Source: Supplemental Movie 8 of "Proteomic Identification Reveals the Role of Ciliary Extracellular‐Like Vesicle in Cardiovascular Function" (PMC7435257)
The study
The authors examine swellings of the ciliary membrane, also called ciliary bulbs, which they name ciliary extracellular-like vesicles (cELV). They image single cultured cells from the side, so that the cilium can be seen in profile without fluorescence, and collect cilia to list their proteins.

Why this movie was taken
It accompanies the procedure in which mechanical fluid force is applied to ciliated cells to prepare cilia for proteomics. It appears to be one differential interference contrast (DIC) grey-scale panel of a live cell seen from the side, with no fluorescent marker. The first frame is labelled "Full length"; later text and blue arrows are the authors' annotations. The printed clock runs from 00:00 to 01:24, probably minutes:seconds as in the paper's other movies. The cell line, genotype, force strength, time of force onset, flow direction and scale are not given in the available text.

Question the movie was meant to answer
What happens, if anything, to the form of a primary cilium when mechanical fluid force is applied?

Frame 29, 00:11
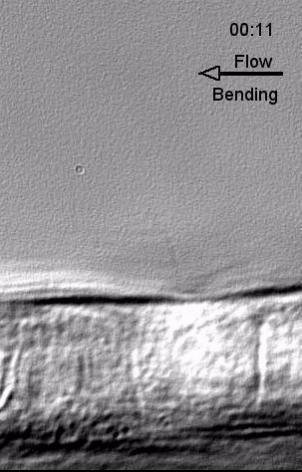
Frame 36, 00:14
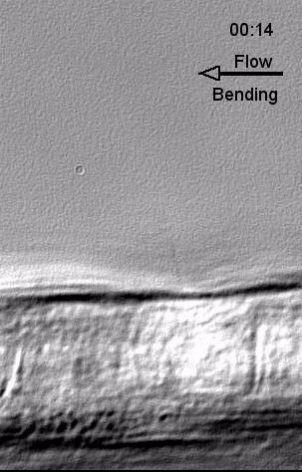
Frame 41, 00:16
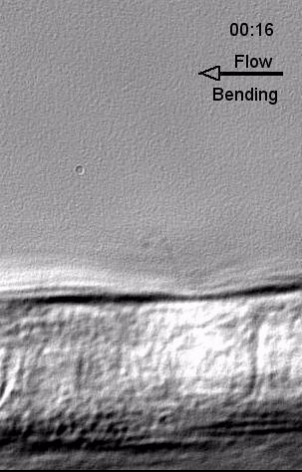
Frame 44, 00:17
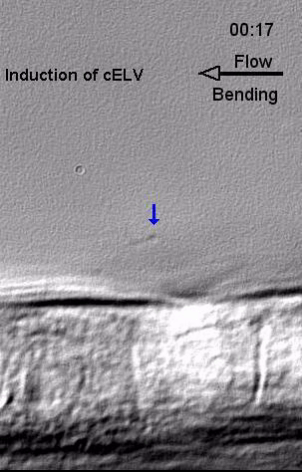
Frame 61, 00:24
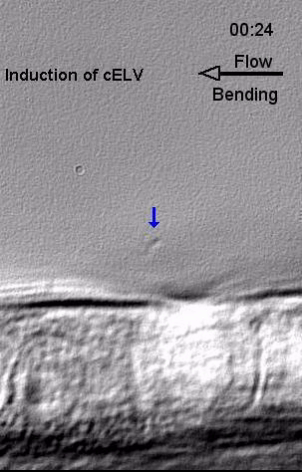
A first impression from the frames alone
The lasting lower swelling sits at nearly the height where the cilium first folded. Seen: at 00:06 the shaft folds at a compact dark spot. From 01:04 the upright cilium carries a lower spot at nearly the same height above the apical surface, roughly 0.4 of the original visible length, and it stays there to 01:24. The notes treat the elbow spot as possibly just a turned shaft and do not link it to the later lower spot. Established: primary-cilium axonemes are not uniform along their length, and some doublets end part-way up. Inference: one site may be both a mechanical weak point and the place where membrane bulges. Either high curvature damages or loosens the membrane there, or an existing structural step (doublet ends, IFT cargo pile-up) sets both the hinge and the bulge. If so, bulb position would be set by axoneme structure and not only by force.

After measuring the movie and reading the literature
A lasting bulb sits where the cilium folded
In one primary cilium filmed before, during and after flow, one of two swellings that lasted sits, within measuring error, at the distance from the cell where the cilium first folded; whether the fold caused it is untested, and chance is not excluded.

The claim that matters here, that folding and bulging share a cause, needs many cilia scored blind, flow reversal and axoneme labels. None is available. What can be tested is whether the two places match, and in one cilium they do.

When flow starts, the straight shaft folds by 75-78 degrees at 74.4 +/- 0.4 px from the base, in 5 of 5 distinct images while the fold drops. Before flow that place looks like the rest of the shaft. After flow, the stump carries its lower bulb at 69.7 +/- 1.2 px in 17 images. The surface line used as the base moves by up to 14 px, so the true difference is between -5 and +8 px, about 0.2-0.4 um, close to the resolution. In between, the inner spot under the authors' first cELV arrow is at 68-74 px, and a spot at 72-78 px is seen in 13 of 13 images chosen for visible spots, though it is missing from the automatic list in four others. Spot identity across the recoil is not proven: the spacing to the next bulb jumps from 17.5 to about 33 px.

Several measurements go against a causal reading. Only 1 of 2 lasting bulbs and 1 of about 4 in-flow spots match the fold. Chance alone would put one of four spots within 5 px of a fold 24-54% of the time. Later in flow the larger bend is at the 43 px spot, which does not last, so the hinge is not fixed. The cut was at or beyond the 102 px bulb, not at the hinge. The dark spot at flow onset may be only the turned shaft.

Of two other testable cilia, one agrees. In Movie S4B a bulb sits at a roughly right-angled corner, 79-80 px from the base when upright but 88-95 px when leaning; after the distal part is lost, the stump ends at 83-86 px. The bulb is there from the clip's start, so order is unknown, and the corner may be where the stiff core ends (inference). Movie S2 bends at its base with tip bulbs only.

Figures S8 and S1 and the passages read do not link bulbs to a fold. The nearest opened work is a 2012 abstract describing hinged or kinked bending without bulbs; bulbs themselves are known. What remains new is the co-location. The closest earlier paper on bulbs could not be read.

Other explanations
These are not mutually exclusive.

1. Chance (about 40%). A random fold matches one of the two post-flow bulbs within 5-8 px 11-20% of the time along the whole shaft, 27-47% between 40 and 110 px. With four in-flow spots, a 5 px match has probability 0.24-0.54, and 0.38-0.83 at 8.4 px. One cilium cannot exclude this. Against: spots near this position in most of the flow period, and S4B.

2. Optical effect for the frame-16 elbow spot (about 60% for that spot). A shaft turning toward the viewer or across the DIC shear axis looks dark without swelling. For: it appears at once, and falls from 18.7 to 8.6 units in the next distinct image. It does not explain the post-flow spot on a straight shaft.

3. The bulb makes the fold (about 10%), by drag or a hidden small swelling. Against: nothing resolvable before flow; a swelling below about 0.2 um could be missed.

4. The corner is where the stiff axoneme ends and a soft membrane tail begins (about 15% here, likelier in S4B). Against it here: the stump stays nearly straight past 70 px to its bulb at about 102 px.

5. Mistaken identity (about 25%). The later lower spot could be the in-flow 43 px spot seen with less foreshortening: its distance to the 76 px spot is 33-34.5 px, like the post-flow pair. Against: it fades by about frame 116, while the 75 px spot is seen to frame 154.

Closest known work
Nearest opened: PMC3555858 (Jacobs et al. 2012 meeting abstract, opened in full). Under flow, cilia bend smoothly, rotate rigidly, or bend 'in a hinged or kinked pattern'. Same: hinged bending. Differs: no bulbs. What is left as new: only the co-location of a hinge with a lasting bulb.

PMC7435257 (source, opened): shear induces moving bulbs. Differs: no link to a fold.

PMC4629161 (opened by keyword): ciliary bulbs of 80 nm to about 1 um by freeze-fracture. Differs: no flow or hinge in the passages found.

PMC8077156 (opened by keyword): cilia release vesicles under shear. Differs: proteomics, no position along the shaft.

PMC7105448 (abstract only): axoneme persistence length depends on cilium length. Differs: not local stiffness or bulbs.

PMC4505836 (not readable): Mohieldin et al. 2015, 'Protein composition and movements of membrane swellings associated with primary cilia', probably the source of the flow-induced bulb claim. It is the main unread risk.

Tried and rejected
- Heights in raw camera pixels as the sole measure: rejected, because the apical line shifts up to 14 px.
- A pre-existing bulb at the hinge: none above shaft level. The darkest pre-flow place is instead near y=199, about 100 px up, near the later upper bulb; at 6-7 units against 4-6 for its neighbours this is too weak to use.
- A single hinge fixed throughout flow: rejected, since the larger later turn is at 43 px.
- Hinge as cleavage site in this movie: rejected, since the stump continues to about 102 px.
- Stage drift: the cell interior moves 0.5 px or less vertically and about 3 px or less sideways.
- Automatic spot lists in Movie S4 are contaminated by printed arrows, and several shaft fits failed (for example frames 1051, 1216); only positions agreeing with the pictures were used.

